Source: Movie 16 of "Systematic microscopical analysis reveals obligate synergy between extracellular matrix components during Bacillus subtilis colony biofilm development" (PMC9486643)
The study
The authors use time-lapse confocal imaging of colony biofilms on agar, comparing strain NCIB 3610 with mutants lacking extracellular matrix components, to follow how the growing biomass moves.

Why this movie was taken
It looks at cell chains at the biofilm periphery, outside the original inoculum spot. The strain is probably wild-type NCIB 3610 (no label in the frames). About 20% of the founding cells constitutively express GFP (shown in grey) and 80% are unlabelled, so the GFP cells give contrast within the dense biomass; dark areas may hold unlabelled cells or bare agar. Single panel, oriented with the colony interior to the left and the outside to the right. Growth at 30 °C on MSgg agar; imaging in this set-up started about 10.5 h after deposition, one image every 10 min, field about 890 µm wide (10x objective). No clock is printed. Green arrows were added by the authors.

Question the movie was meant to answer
How do the cell chains move and arrange themselves at the edge and behind it over time?

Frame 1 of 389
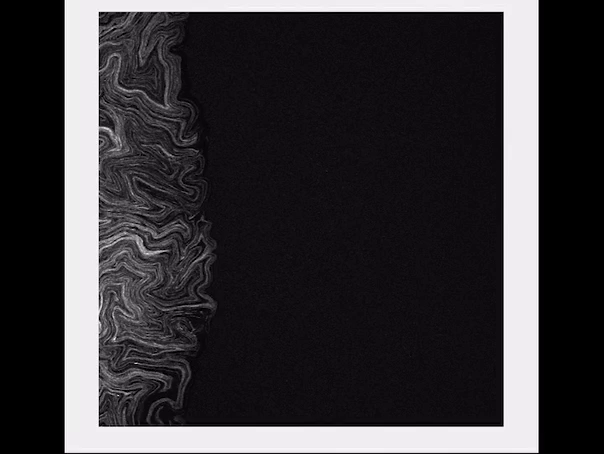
The edge of a *Bacillus subtilis* colony is about to spread over agar, already organised as folded chains of cells rather than separate swimming rods. In *B. subtilis*, matrix-forming cells switch down motility and the autolysins that separate daughters, so divided cells stay joined end to end. Every cell in a chain can elongate, so a chain lengthens along its whole length; held by neighbours, agar friction and secreted matrix (exopolysaccharide, TasA fibres), it tends to buckle sideways instead of sliding straight. The movie asks how such chains carry the edge outward and what becomes of their folds behind it.

At about 10.5 h, the GFP cells trace long, continuous threads lying side by side, as expected if descendants stay linked to their founders. Behind the edge these bundles make tight meanders and hairpins, which suggests that growth has already compressed and buckled them. At the front, many bundles turn back as closed loops or run along the margin, and few free tips show, so the colony probably advances by pushing out loops. The margin is lobed, implying uneven local advance. Some bundles are brighter, probably from more labelled or stacked cells. The agar beyond shows no GFP cells, though unlabelled chains could extend slightly past the visible edge.

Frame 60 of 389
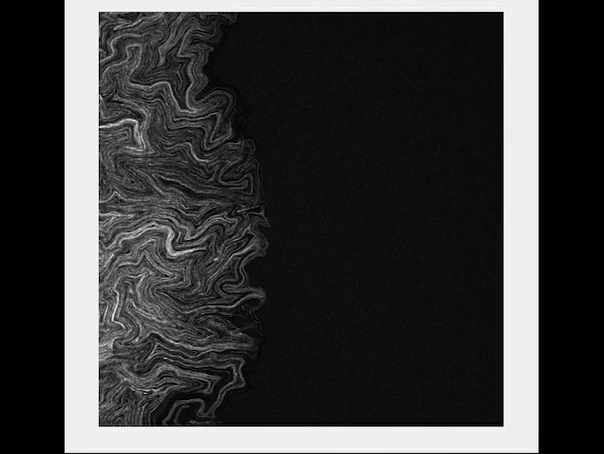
The colony is expanding as a growing sheet, with chains behind the front carried outward along with it. The edge has advanced roughly 110 µm, while a bright folded bundle well behind it has moved about 65 µm with its bends still recognisable. The distance between bundle and edge has widened by about a third, so biomass is being added within this band, probably by cells elongating along the chains; growth at the margin alone would have left the bundle in place. Chains largely keep their neighbours, which suggests that end-to-end linkage and close packing, perhaps helped by matrix, limit mixing.

At the margin, existing loops enlarge: one has swelled into a rounded lobe, and another juts out as a finger beside a deepening fold. Chains there probably lengthen faster than the front can advance, so the excess length buckles toward free agar. This supports advance by loops, with no obvious stream of separate cells leaving the edge.

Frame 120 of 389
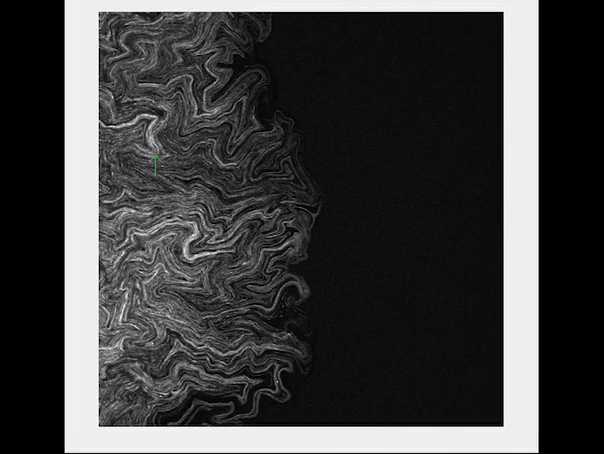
The colony spreads by growth through a band behind its edge, and older folds slow because the edge leaves them behind. Each 10-min image is repeated for about 15 movie frames, so this interval lasts only about 40 min; in it the foremost lobe again advances about 115 µm, nearly 3 µm/min, but the bright S-shaped bundle followed earlier moves only about 37 µm, keeping its bends. The gap between them widens by more than a third again. Outward movement falls off smoothly inward, from about 2 µm/min just behind the edge to about half that 200 µm in and a quarter 350 µm in, much as in the previous interval. The bundle's growing distance from the edge can therefore explain its slowing. Chains further in probably elongate more slowly as nutrients deplete, or lose some growth to upward stacking, which one image plane cannot separate.

In the band between, chains are still buckling: a gently wavy bundle running toward the edge has folded into a row of sharper bends, as expected when it lengthens faster than its surroundings let it slide. At the front, the protruding finger curls into a hook, while chains along the foremost lobe lie nearly parallel to the margin, perhaps drawn taut. The arrowed bundle also moves outward and its bent limb lengthens, with its fold intact.

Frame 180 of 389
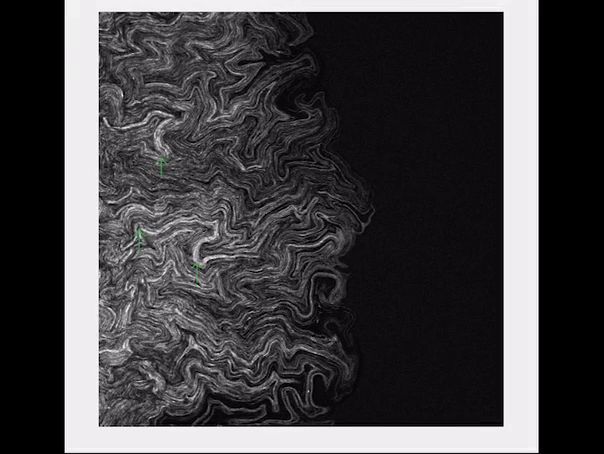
The colony is leaving a slowly creeping zone of folded chains behind its moving edge. The foremost lobe again advances about 120 µm in 40 min, but the S-shaped bundle moves outward only about 22 µm, slowing smoothly through the interval, and the other two arrowed bundles about 16–18 µm. These folds keep their overall shape, so they probably persist because net lateral growth has faded there and neighbours, matrix and agar adhesion hold them. Slower elongation where nutrients are depleted could cause this, as could growth redirected upward.

The steady front despite this slowing suggests that a peripheral band of growing chains sustains expansion; outward speed still falls with distance behind the edge as before, so the band appears to travel with the front. The S-bundle's straight outer limb lengthens toward the edge while its bend barely moves, consistent with growth or drag grading outward along the same bundle. Nearer the margin, bends in the wavy bundles deepen, the hook curls back on itself, and neighbouring loops become tall, narrow hairpins. Dark pockets are partly enclosed between them, though unlabelled cells may lie inside.

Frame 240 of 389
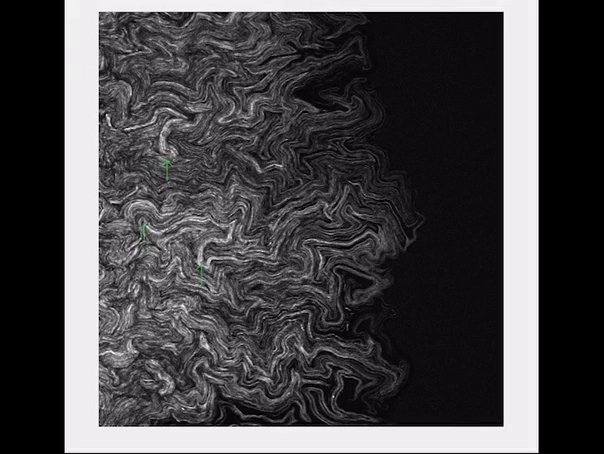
The colony still advances through growth in its outer band, while the folds behind are nearly locked in place. The foremost lobe gains another 110 µm or so, whereas all three arrowed bundles creep outward only about 10 µm, so the S-shaped bundle has now slowed to match the others. These older folds are not frozen, however: an arch beside one arrow grows rounder, and the S-bend tightens. Residual elongation probably feeds local buckling there rather than outward flow.

Nearer the margin, chains are both carried and stretched out. The hook's outer end moves roughly 100 µm and its inner hairpin about 60 µm, drawing its dark pocket into a triangle; the cleft beside the upper finger lengthens similarly. These pockets enlarge instead of filling, suggesting that linked cells extend as coherent bundles around bare agar, although unlabelled cells could be present inside. Short bright fragments beside the hairpin travel with it, consistent with passive transport rather than swimming.

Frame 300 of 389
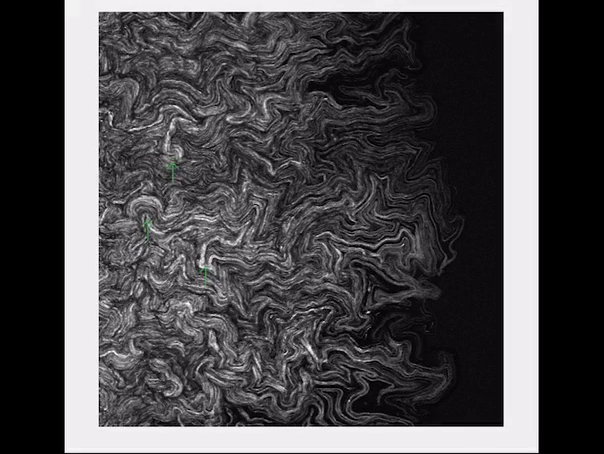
The colony's growing rim is evening out while the folded region behind stays nearly stationary. The foremost lobe gains only about 85 µm in 40 min, whereas the fingers and lower lobe that trailed it gain 100–110 µm, so the rim as a whole still advances about 100 µm. The upper and middle arrowed bundles move only about 8–10 µm and the S-shaped one about 5 µm, with their folds intact. Expansion therefore still depends on the outer band, and the leading lobe may be slowing locally as its loops spend growth on buckling.

Chains beside the pockets are drawn outward faster at their outer ends. The hook's tip moves roughly 110 µm but its pocket's inner corner only about 50 µm, so the two arms lengthen and lie together in a pointed bundle. Farther in, chains are compressed: the inner hairpin crumples into a broader, kinked fold, and a sharp fold nearby brightens, perhaps because cells stack there. Faint threads in the bay beside the hook show that it is not wholly bare agar, so unlabelled chains probably occupy part of it.

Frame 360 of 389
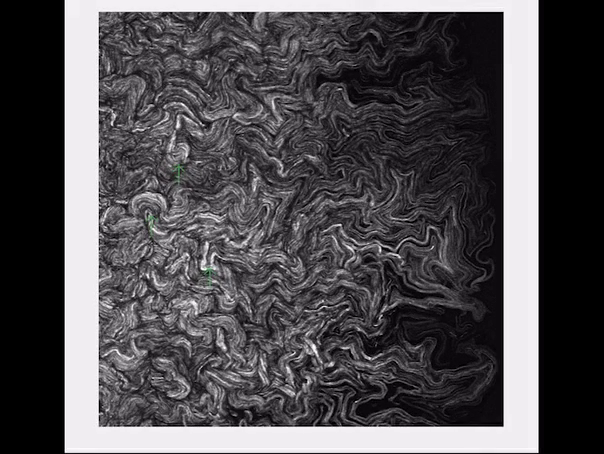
The colony's rim is close to level over much of its length while the older folds stay nearly in place. The foremost lobe advances only about 65–70 µm in 40 min, against roughly 90–115 µm for the fingers and lower lobe; the hook and lower lobe have drawn level with it, while the topmost finger still trails by about 90 µm. The arrowed bundles creep outward by about 10 µm or less, but the upper one curls into a tighter whorl and the arch beside the middle one rounds toward a mushroom shape, supporting residual elongation that goes into local bending.

Inside the slowing lobe, a bright bundle folds from gentle waves into sharp zigzags, so its extra length is probably buckling instead of pushing the front. Beside the upper cleft, a chain bundle arches into the open space, where resistance is presumably lower. The hook's two arms close together farther outward, and its pocket no longer clearly enlarges. In the neighbouring bay, faint loops lengthen and spread, so linked, sparsely labelled chains are colonising it, probably alongside unlabelled ones.

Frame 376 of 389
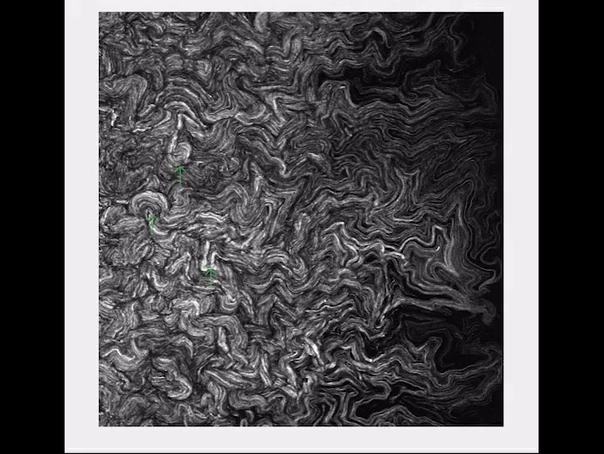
The colony keeps expanding through its outer band, with no sign of a general stop. Only one new 10-min image separates this frame from the last, so small shifts are expected: the hook's tip advances about 20 µm, or 2 µm/min, and the arrowed bundles about 2 µm or less, close to their recent rates. The foremost lobe, the hook and the lower lobe have all reached the limit of the field, so their lead over one another can no longer be measured.

The zigzag bundle inside the foremost lobe shows the gradient within one structure: its outer end moves about 11 µm, its middle about 7 µm and its inner end only about 4 µm, while its tallest bend rises slightly. Its chains are therefore both drawn outward and still buckling, probably because they elongate faster than the front makes room. The hook's pocket corner moves only about 7 µm as its arms extend. In the bay, faint loops travel outward with the neighbouring bundles by about 13 µm, again suggesting transport by growing chains. The older whorl and mushroom-shaped arch persist.

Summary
The colony spreads as a sheet of end-to-end cell chains that elongate along their length, push loops outward and buckle where neighbours, and probably matrix and agar friction, resist. In a chaining laboratory strain, friction with agar was found to localise such buckling (PMC6533293). The file repeats each image for about 15 frames, so it holds 26 images and, at 10 min per image, covers only about 4.2 h, from about 10.5 to 14.7 h if the start matches the companion movies. Chains are already folded behind a lobed edge at the start. The mean edge advances steadily at about 2.6 µm/min (155 µm/h).

Outward movement is about 2 µm/min just behind the edge, half that 200 µm in, and about 0.2 µm/min beyond 500 µm. This profile stays nearly the same and travels with the front. The S-shaped bundle therefore moves about 63, 37, 22 and then 9 µm per 40 min as the edge leaves it behind. Nutrient depletion could set the width of the moving band, as could growth redirected upward; the movie cannot separate them. The foremost lobe gains 105–120 µm per 40 min for the first 160 min (to frame 240), then about 88 and 66 µm, while the hook and lower lobe draw level by frame 360. Older folds creep and tighten into a whorl and a mushroom-shaped arch, and the outer band is still expanding at the end.

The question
The movie answers this clearly for motion and arrangement in the plane, but only partly for mechanism. At the edge, chains move outward as coherent bundles, forming loops, fingers and hairpins; their outer ends travel faster than their inner ends, so bundles are drawn out while others zigzag (frames 240–376). Behind the edge, bundles first travel and fold, then creep at a small fraction of the front's speed, keeping their overall folds while bending locally (frames 180–376). Neighbours largely stay together and no block of biomass was seen moving inward. Swimming cells could be missed at 10-min intervals. Growth rate, matrix, adhesion and vertical stacking were not measured, the strain is unlabelled and most cells are dark, so the causes remain inferred. In clocked companion movies, a *tapA tasA* mutant edge advances about as fast, whereas an *epsH* edge moves only about 1 µm/min with sparse zigzags and wide gaps, suggesting that exopolysaccharide aids spreading.

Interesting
1. Gaps between lobes persist: the upper cleft lasts from at least frame 240 to frame 376 (about 90 min), and the hook's pocket grows to about 1,800 µm², then narrows. They could be bare agar, fluid channels with motile cells or unlabelled chains; faint threads in the neighbouring bay favour partial occupation. I am confident they persist, unsure what they contain. Label all cells in a second colour, add a fluid tracer and image every second.

2. Nearly stationary folds continue to tighten into a whorl and arch, and some brighten. They might seed vertical stacking or wrinkles. The tightening is clear; stacking is a guess, because brightness also depends on focus and GFP level. Take z-stacks and compare *eps* and *tasA* mutants.

3. The leading lobe slows while most trailing lobes catch up, though the topmost finger still lags by about 90 µm at frame 360. Internal buckling may absorb the lobe's growth, or local nutrients may run down. I am moderately confident in this partial levelling, as only a few lobes were followed and several reach the field's limit; its cause is unknown. Track many lobes in wider fields, varying agar stiffness and nutrients separately.

